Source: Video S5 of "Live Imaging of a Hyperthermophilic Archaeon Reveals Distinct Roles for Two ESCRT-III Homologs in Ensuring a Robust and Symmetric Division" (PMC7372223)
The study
The authors built a heated microscope chamber, the "Sulfoscope", to film live Sulfolobus acidocaldarius, an archaeon that grows at about 75°C in acid. They use it to study cell division and what two related ESCRT-III proteins, CdvB1 and CdvB2, do in it, by filming strains lacking one or the other.

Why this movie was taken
It compares two strains that both lack the cdvB2 gene. Left: ΔcdvB2 with an empty plasmid (pSVA). Right: ΔcdvB2 with a plasmid carrying normal cdvB2 under an arabinose-inducible promoter (labelled "rescue"). Both were grown overnight with arabinose. Cells are held under a soft Gelrite pad. The single grey channel is most likely Nile Red, a membrane dye, which the methods say was used alone for measuring divisions; DNA is then not labelled. Such movies were taken every 30 s to 1 min; the exact interval here is not given, and no clock or scale bar is visible. The yellow circles are the authors' marks; the caption does not explain them.

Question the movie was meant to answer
How do the cells and their divisions compare between the two strains?

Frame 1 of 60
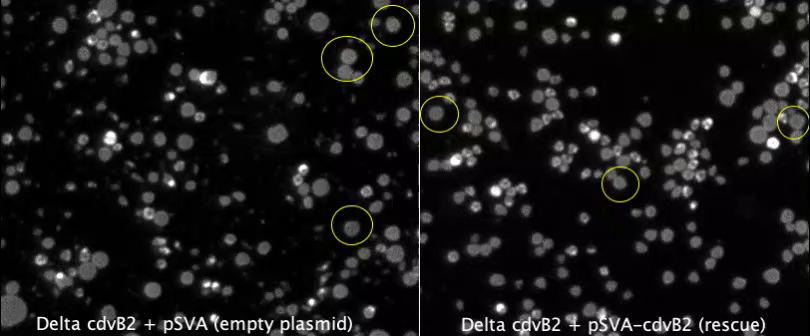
Sulfolobus cells divide with an ESCRT-III machine related to the one that cuts membranes in our own cells. Work in this genus shows that a CdvB ring first assembles at mid-cell and recruits CdvB1 and CdvB2. The proteasome then removes CdvB, freeing CdvB1 and CdvB2 to constrict the membrane until two equal daughters separate. Both populations here lack chromosomal cdvB2; only the rescue cells can make the protein, from the arabinose-driven plasmid. The movie therefore asks what CdvB2 adds when CdvB1 is still present.

The empty-plasmid population already carries the record of earlier faulty divisions: it mixes very large spheres, including a giant at the edge, with mid-sized cells and many tiny bodies. Oversized cells would result if division failed while growth continued, and tiny ones if the cut fell off-centre, though a still frame cannot prove either, and some small bodies may be debris or vesicles. The rescue cells are much more uniform, so restored CdvB2 probably returns size control. Very bright cells occur in both strains and may be damaged, taking up more dye. The marked cells show no clear furrow yet; one marked empty-plasmid cell touches a neighbour, which need not be its sister. DNA is probably unlabelled, so its partitioning cannot be judged.

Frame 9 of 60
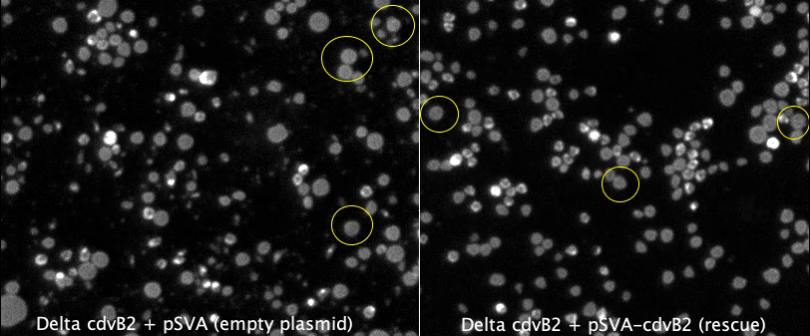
Neither strain has visibly started to cut a marked cell in two: the circled cells stay rounded and show no convincing furrow. At the typical sampling rate this interval covers only about 4 to 8 minutes, short against a cell cycle of several hours, so an absence of visible growth is expected and says nothing yet about the mutant's division speed. The touching pair in the empty-plasmid strain also remains two round bodies, with no sign of a new cut.

What does move is the tiny bodies of the empty-plasmid population. They shift, turn and come and go between frames while the larger cells beside them hold their places. They are probably too small to be pinned by the pad and drift by Brownian motion, so those appearing beside a marked cell need not have budded from it. Their scarcity in the rescue fits a link to missing CdvB2, but drifting cannot distinguish small cells from vesicles or debris.

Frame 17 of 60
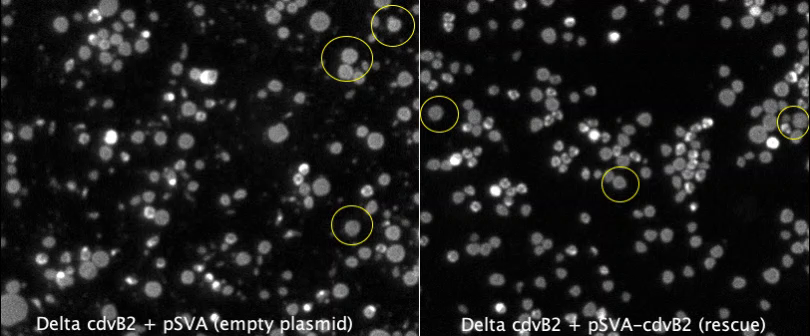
Without CdvB2, the marked cell next to the touching pair may be starting to divide: in the last few frames its round outline gains a blunt shoulder on one side, still too faint to call a furrow and easily confused with a passing small body. The touching pair is still two rounded bodies and the third marked cell stays round. In the rescue, the marked cells also stay round, although a clump of small bright cells shifts beside the edge cell without altering it.

One small empty-plasmid body does leave a very bright cell and its mid-sized neighbour about halfway through, then wanders nearby. It was already a distinct sphere touching them, and no neck narrows first, so it probably came loose rather than being cut off by CdvB1. Another small body turns on the spot, showing that it is elongated and unevenly stained, perhaps a misshapen cell or fragment.

The earlier link between mobility and tiny size needs loosening: a pair of rescue cells also comes away from the edge of a dense cluster and drifts off together, so weak anchoring matters too.

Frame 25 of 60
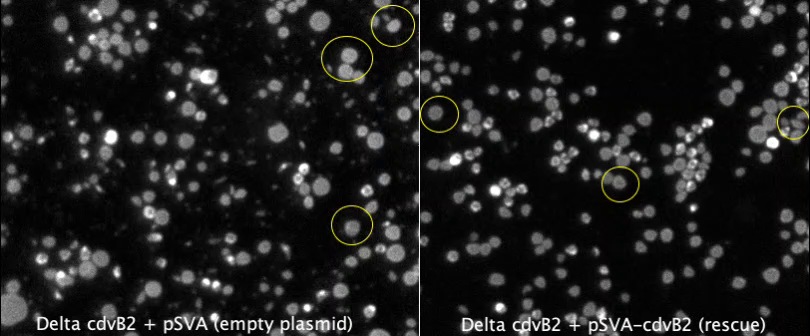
Without CdvB2, the marked cell next to the touching pair now divides off-centre. A groove sets off its shoulder over about three frames, and by frames 21 to 22 a small, dim oval body lies beside a larger cell. The larger cell is left oval, flattened on the side facing the small body, and about a sixth smaller in area than its mother; this lasting change separates a real cut from a passing drifter. The small product covers only about a third of the area of the large one, and it soon shifts about, so the pad does not hold it. CdvB1 is the likely constrictor. Earlier work links loss of CdvB2 to division filaments that detach and slip before an asymmetric cut [PMC8740586], which would fit, though no ring is labelled here.

With CdvB2 restored, the marked cell at the population's edge divides near its middle. A notch shows at about frame 19, and two oval daughters of similar area lie apart by frame 21. The bright clump beside it had moved earlier and is not a daughter. The other two marked rescue cells remain round, as do the touching pair and the third marked mutant cell.

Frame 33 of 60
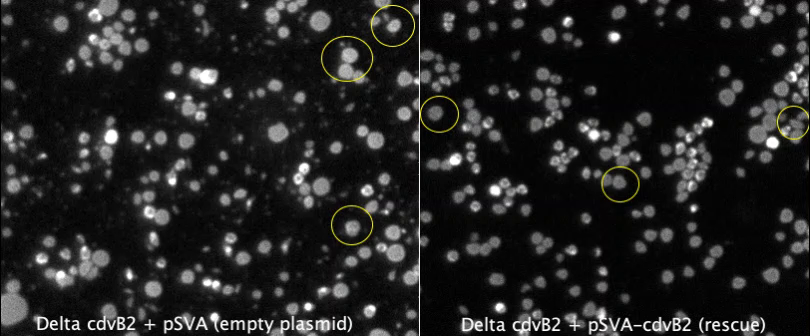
Without CdvB2, a second cell divides: a large, unmarked cell in the cluster near the giant. Its staining turns slightly uneven, then between frames 30 and 31 a dark cleft opens across it and leaves two abutting bodies. Cutting is therefore not abolished, and CdvB1 is the likely remaining constrictor.

The cleft lies to one side of the middle: the smaller half looks roughly half the area of the larger, although overlap and crowded neighbours make this rough. The two halves together keep the mother's round outline. That alone is no sign of failure, since wild-type daughters also stay inscribed within the mother's outline just after the cut [PMC8383144].

The marked cell next to the touching pair keeps its oval shape after its off-centre division, while its small sister can no longer be told from other small bodies nearby. The touching pair and the third marked cell show no cut. With CdvB2 restored, the oval daughters at the population's edge stay in place, pressed among neighbours, and the other two marked cells stay round.

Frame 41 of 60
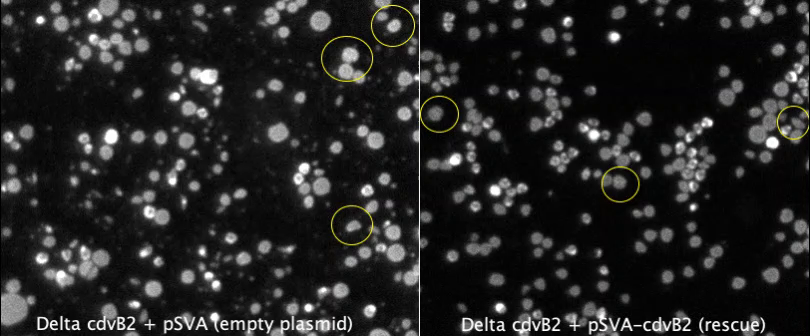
Without CdvB2, the third marked cell divides. A groove crosses it from one side over frames 37 to 39, and in frame 40 the part beyond the groove is gone. A single bean-shaped cell remains, with about two thirds of its mother's area. In the same frame a smaller, dimmer body lies at the edge of its circle, probably the released daughter. The cut was probably uneven, though one daughter tilted or out of focus would also look small. The lost daughter left within a frame, so it was not stuck down or held by a bridge.

A large, unmarked mutant cell at the edge of the field gains a notch on one side near frame 38, and this deepens into its middle by frame 41. One-sided furrows are also seen in about a fifth of wild-type divisions [PMC8383144]. In the touching pair, the partner without other neighbours begins to show a small dent on the side facing its mate.

The cleft cell near the giant keeps its halves flush. With CdvB2 restored, an unmarked cell in the small cluster beside the isolated marked cell becomes notched and then visibly two-lobed; the isolated and central marked cells show no clear furrow.

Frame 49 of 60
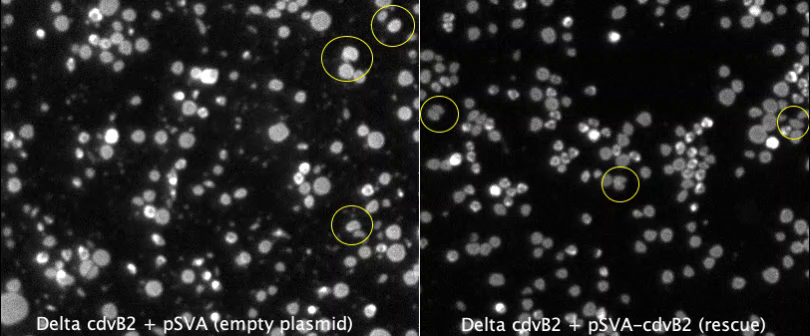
Without CdvB2, the unmarked cell notched on one side now divides fully. Its furrow runs through the middle by frame 45; one frame later two oval daughters have turned and begun to move apart, the smaller with about three quarters of the larger one's area. CdvB2 is therefore not required for either a near-central cut or complete separation, so its loss makes placement unreliable rather than always wrong.

With CdvB2 restored, the unmarked cell beside the isolated marked cell splits at frame 43 into two similar ovals that stay close together in their cluster. The isolated marked cell slowly gains a notch on one side and is two-lobed by frames 48 to 49. The central marked cell becomes notched on one side from about frame 46. Neither of these two is complete, so final symmetry must wait.

The third marked mutant cell stays a single bean-shaped daughter; a small body touches it at times and leaves again, perhaps its sister or a drifter. The dent in the touching pair's outer partner deepens slowly. The cleft cell's halves remain flush, as do the new rescue daughters in their crowd, so staying together need not mean incomplete severing.

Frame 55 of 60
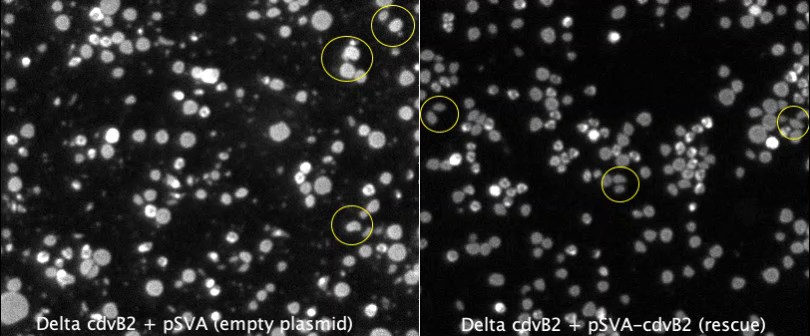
With CdvB2 restored, both marked rescue cells finish dividing. The isolated cell is still two joined lobes in frame 50, and in frame 51 its oval daughters lie apart with a dark gap. The central cell constricts more gradually: its notch deepens and a second one forms on the opposite side, narrowing a waist until two bodies appear between frames 54 and 55. In both, the smaller daughter has about 70 to 75% of the larger one's area, near enough to a mid-cell cut. Slow narrowing followed by release within one frame is shared with the mutant cell that divided earlier, so the abrupt release does not depend on CdvB2.

Without CdvB2, the outer partner of the touching pair is being cut far off-centre. Its dent deepens, and a small, dim lobe stays beside the dent while the main body becomes oval. The lobe keeps its place, so it is unlikely to be a drifter; a brighter body that arrives on the opposite side at the end probably is one. The third marked cell remains one bean-shaped daughter, with small bodies passing beside it. The cleft cell's halves remain flush more than twenty frames after the cut appeared.

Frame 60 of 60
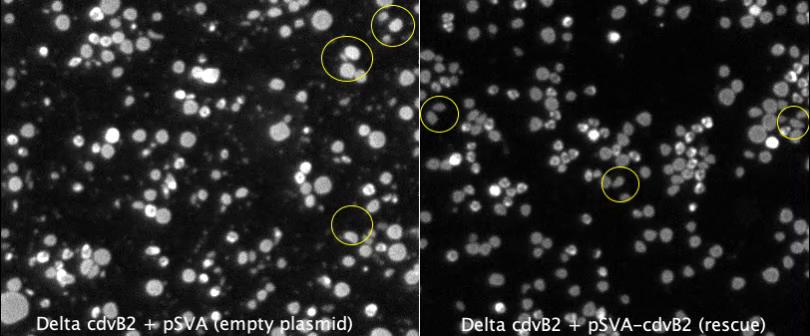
With CdvB2 restored, the central cell's division is complete: in frame 58 one daughter moves well away and the other turns, so no membrane bridge holds them. The isolated cell's daughters also stay apart. Both outcomes fit a ring near mid-cell that severs fully.

Without CdvB2, the outer partner of the touching pair is now distinctly oval, with a small, dim lobe across a dark line from it. This is a strongly off-centre division near its end, though whether the lobe is severed cannot be seen. The third marked cell's remaining daughter turns and slides to the edge of its circle as one piece, as expected for a single cell that lost its sister earlier. The cleft cell's halves remain flush.

Overall, cells with CdvB2 cut themselves into similar halves in all four divisions that can be followed. Cells with only CdvB1 still divide, but their five cuts range from near-central to one that leaves a third-sized daughter and one that trims off a still smaller lobe. CdvB2 therefore seems to matter for placing the cut more than for making it. So few cells cannot establish how often placement fails.

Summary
Sulfolobus divides with an ESCRT-III machine. Work in this genus shows that the proteasome removes CdvB from the mid-cell ring, freeing CdvB1 and CdvB2 to constrict the membrane. Both strains here lack chromosomal cdvB2, and only the rescue can make CdvB2. At the typical sampling rate, 60 frames span about 30 to 60 minutes.

From frame 1, cells without CdvB2 range from giants to tiny bodies, whereas rescue cells are more uniform. That difference predates filming and probably records many earlier divisions.

With CdvB2 restored, four cells divide into similar halves: the marked edge cell (frames 19 to 21), an unmarked cell beside the isolated one (split at 43), the isolated cell (split at 51) and the central cell (split at 55).

Without CdvB2, five cells divide or begin to. The marked cell next to the touching pair sheds a small daughter (frames 18 to 22). A cell near the giant clefts at frame 31. The third marked cell loses one daughter at frame 40. An unmarked cell at the field's edge splits almost centrally at frame 46. The outer partner of the touching pair is trimming off a small lobe by frame 60. CdvB1 probably drives these cuts.

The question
Largely yes, for a few cells. Cells lacking CdvB2 vary widely in size from frame 1, and the plasmid-borne gene largely restores uniformity, which ties the defect to CdvB2. The divisions show how this could arise. In all four rescue divisions the smaller daughter has about 70 to 90% of the larger one's area. Without CdvB2 that figure is about a third in the marked cell by frame 22 and lower still in the touching pair by frame 60; the cleft cell and the third marked cell are probably uneven, and one division is near-central (about 75%, frame 46). Markedly unequal daughters are rare in wild type, 2 of 86 divisions in another study [PMC8383144]. Loss of CdvB2 therefore makes the cut's position unreliable without abolishing cutting. Too few divisions are visible to measure failure rates, and with an unknown frame interval the speed of constriction cannot be given.

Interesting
1. The cleft mutant cell's halves stay flush for nearly thirty frames. Severing could be incomplete, but daughters of the unmarked rescue cell also stay close in their crowd, and another mutant cell separates fully, so crowding is the simpler reading. Elsewhere, CdvB2 that cannot be disassembled blocks the final separation, whereas its absence need not [PMC10017037]. Confidence is low. Testing dye exchange between halves in sparsely plated cells would decide.

2. Tiny mobile bodies are abundant without CdvB2 and scarce in the rescue. The off-centre division at frame 22 shows one being born, so many may be undersized daughters, perhaps with little or no DNA. Vesicles are less likely, since deleting CdvB2 abolishes extracellular vesicle release [PMC10017037]; debris remains possible. Confidence is moderate. DNA staining and longer lineage tracking could identify them.

3. Slow furrowing ends in an abrupt release within one frame in both strains, and daughters then turn or move apart. Wild-type daughters also spring apart, as if stored tension were released [PMC8383144]. Since a cell lacking CdvB2 does it too, the tension may lie in CdvB1 or the S-layer rather than in CdvB2. Drift could add to the movement. Confidence is low to moderate. Faster imaging of S-layer mutants, alone and combined with loss of CdvB2, would test this.

